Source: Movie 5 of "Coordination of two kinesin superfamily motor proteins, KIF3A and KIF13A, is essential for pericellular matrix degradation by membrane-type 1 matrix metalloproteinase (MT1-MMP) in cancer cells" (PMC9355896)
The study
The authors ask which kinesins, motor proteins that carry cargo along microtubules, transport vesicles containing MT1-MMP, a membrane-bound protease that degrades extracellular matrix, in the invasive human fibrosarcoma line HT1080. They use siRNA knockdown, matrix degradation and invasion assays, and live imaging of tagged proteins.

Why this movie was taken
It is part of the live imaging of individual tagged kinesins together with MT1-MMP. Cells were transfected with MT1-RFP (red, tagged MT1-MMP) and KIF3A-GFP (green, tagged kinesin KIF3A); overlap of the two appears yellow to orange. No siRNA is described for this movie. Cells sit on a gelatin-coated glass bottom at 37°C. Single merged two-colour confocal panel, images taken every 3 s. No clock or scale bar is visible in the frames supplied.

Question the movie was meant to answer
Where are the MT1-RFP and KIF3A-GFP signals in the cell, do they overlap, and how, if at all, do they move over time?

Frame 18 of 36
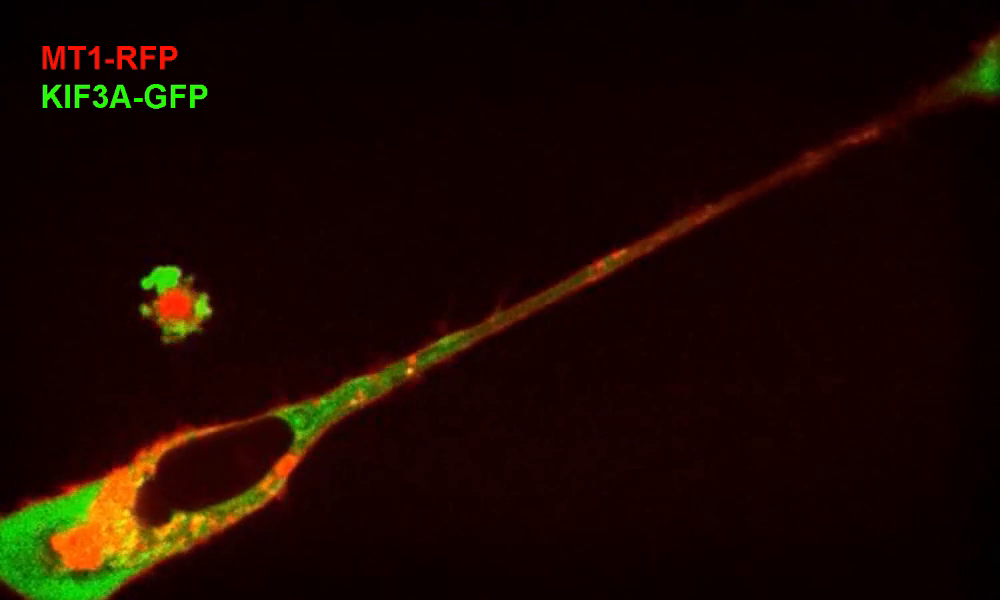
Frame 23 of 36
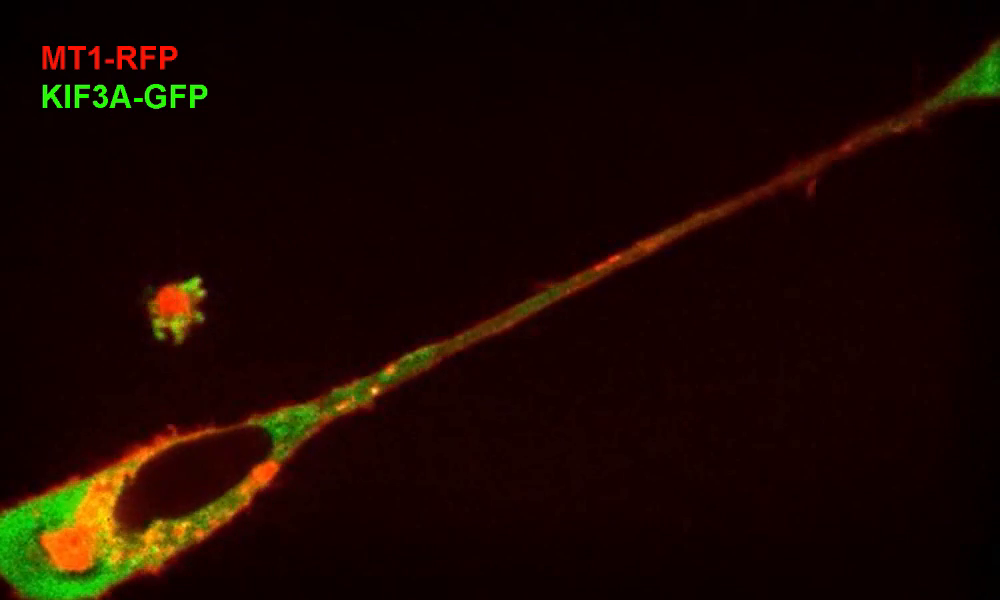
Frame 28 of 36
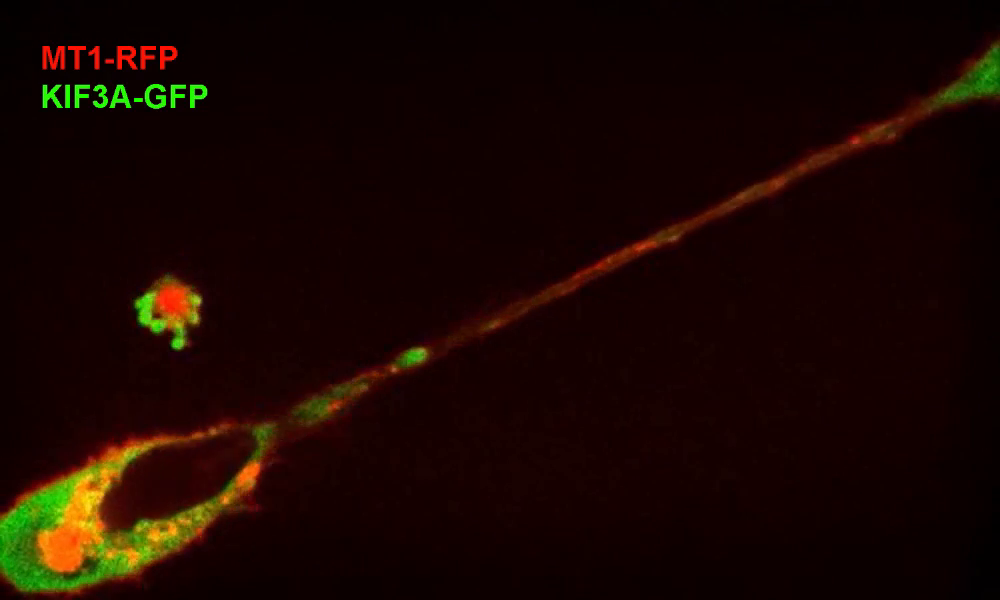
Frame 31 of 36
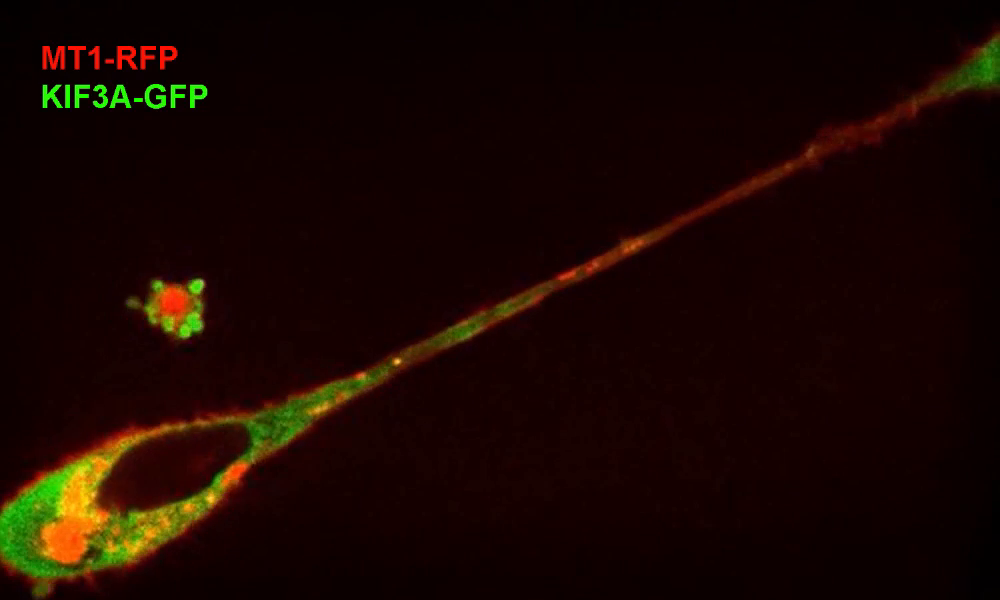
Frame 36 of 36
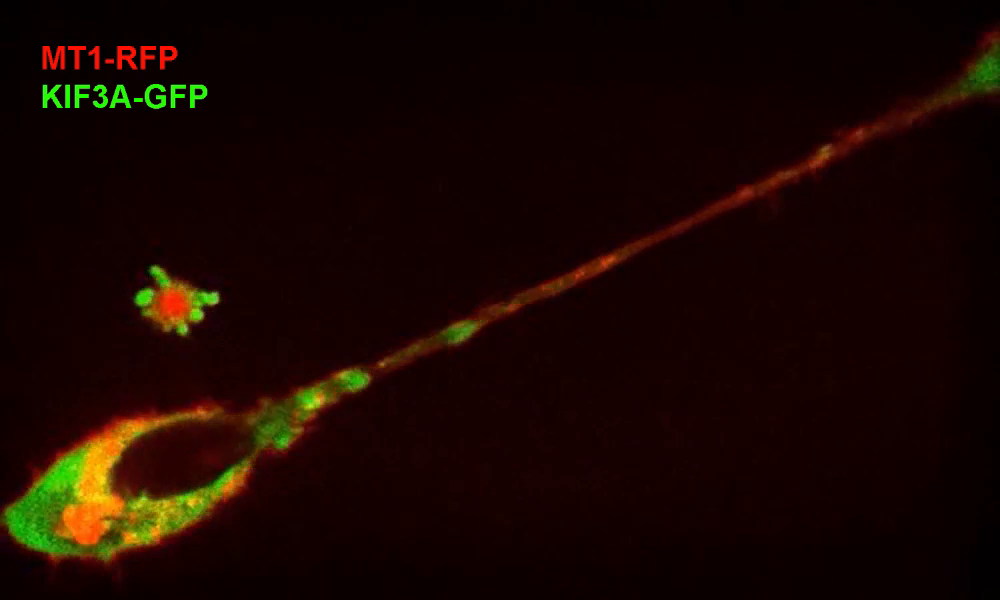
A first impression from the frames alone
A spot with coincident MT1-RFP and KIF3A-GFP peaks turns from inward to outward movement while the body is still retreating. Seen: a compact spot with both signals moves toward the oval until about frame 24, then lies farther out by frame 29 and stays sharp there. The oval is still moving the opposite way for most of that time. Inference: this is the strongest candidate in the movie for active outward movement of a carrier bearing motor and protease, because bulk retraction has the wrong sign. The earlier inward excess over the oval would need a second motor or uneven flow. Established: in macrophages kinesin-2 moves MT1-MMP vesicles outward and dynein moves them inward. Weak point: the spot dims and the process base reshapes in frames 26-28, and a KIF3A-rich bead comes inward to about the same place by frame 29. The sharp spot of frames 29-31 could therefore be a different one that arrived from farther out with the bead.

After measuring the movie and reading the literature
A protease spot apparently reverses in a retracting tail
In one retracting cancer cell, one spot carrying both a matrix-cutting protease and a motor protein drifts toward the cell body and then apparently turns and moves about 4 micrometres outward, but the turn happens while the neck of the cell pinches, so motor transport cannot be told from local squeezing.

This is one spot in one cell, and the frames that matter are the dimmest. The body of a fibrosarcoma cell retreats down a thin process; the outer end of its dark oval moves from +61 to -55 px between frames 1 and 29. A compact spot labelled for MT1-MMP and KIF3A moves inward, from s 145 in frame 14 to 79 in frame 24, faster than the oval.

The first reader did not mention a second, broader, red-rich spot on the opposite edge of the neck. The two draw level in frames 25-26 as the neck narrows and dims. In frame 29 a compact dual spot lies at s 113 and a broad red-rich one at s 82. Distance cannot say who is who. Green-to-red ratio can, in part: 0.82 before and 0.81 after for the dual spot, 0.50 and 0.41 for the red-rich one, with matching sizes. But in frame 26 the ratios do not separate, some values overlap, red is saturated, and weak dual peaks exist farther out. I put identity at about 70%.

If it is one spot, it moved about 34 px (roughly 4 um) outward while its neighbour went 18 px inward, the oval 17 px inward, and a green bead inward past it; two weak spots nearby hardly moved. Bulk retraction cannot do this. A motor would. So might local squeezing: just then green signal leaves the pinched neck and the bead outside it fills. Signal is lost overall at the same time, so flow cannot be measured. I give motor transport of this spot about 40%, squeezing 30%, and the identity or focus alternatives 30%. Nothing tests whether KIF3A does the work, or which way microtubules point.

Speed does not help. The legend says 3 s per frame, but Fig. 5g of this cell steps by 20 s and Methods allow 2-30 s. The paper's own mean speeds range from about 0.03 to 0.8 um/s.

The event repeats in 0 of 4 other movies, of which only Movie 6 was a usable test, and that has no pinching neck. The paper reports linear and oscillating dual vesicles; its figure follows another vesicle, and its circle marks this one only on the inward leg. The nearest opened paper is the source itself. Opposite-direction transport of MT1-MMP vesicles is already attributed to kinesins and dynein. What is left is a single ambiguous example of a known behaviour.

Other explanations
1. B is one spot, pushed outward by local squeezing or neck reshaping: about 30%. For: green redistribution and timing. Against: A in the same neck moves inward, the s 73 spot is still, and B ends up outside the inward-moving bead. A divergent squeeze could still do much of this.
2. The f29 spot arrived with the bead from farther out: about 15%. For: weak dual peaks do exist outside and in the bead rim, and everything is dim in f26-f28. Against: none outside matches B's strength in f23-f25, and a compact dual spot (ratio 0.66-0.72) already lies inside the bead at s 107 in f28.
3. B and A did not cross, and A reversed: about 12%. For: distances as good. Against: colour and size would both have to exchange.
4. Focus or tilt alone: about 3%. It may explain the dimming but not easily opposite axial shifts of two adjacent spots (inference).
Excluded: whole-cell retraction or stage drift, wrong sign.

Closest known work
PMC9355896 (source, opened in passages) is nearest: same cell line, markers and movie, linear or oscillatory dual vesicles. Left as new: only one apparent inward-to-outward turn during tail retraction. PMC10494930 (opened in passages): MT1-MMP vesicles in macrophages; cites Wiesner 2010 for kinesin-1 and -2 outward and dynein inward; differs in cell type and finds only 2.0% KIF3A overlap. Wiesner 2010 itself was not available. Abstract only: PMC10662051 (reversals with dynein and kinesin-3 in vitro), PMC9545524 (kinesins against dynein in vitro), PMC9452499 (bidirectional lysosomes).

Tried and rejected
Automatic tracking did not recover the outward leg: its best outward five-step move in the main movie was 0.74 um, because the spots fade and cross; it failed on the case I can see, so it says nothing about frequency. Linking by distance: undecided. Neck texture correlation at s 200 and 280 was unstable and not used. A conserved-green flow estimate was tried and failed because total green is not conserved. KIF3A knockdown against control movies: not a matched test.

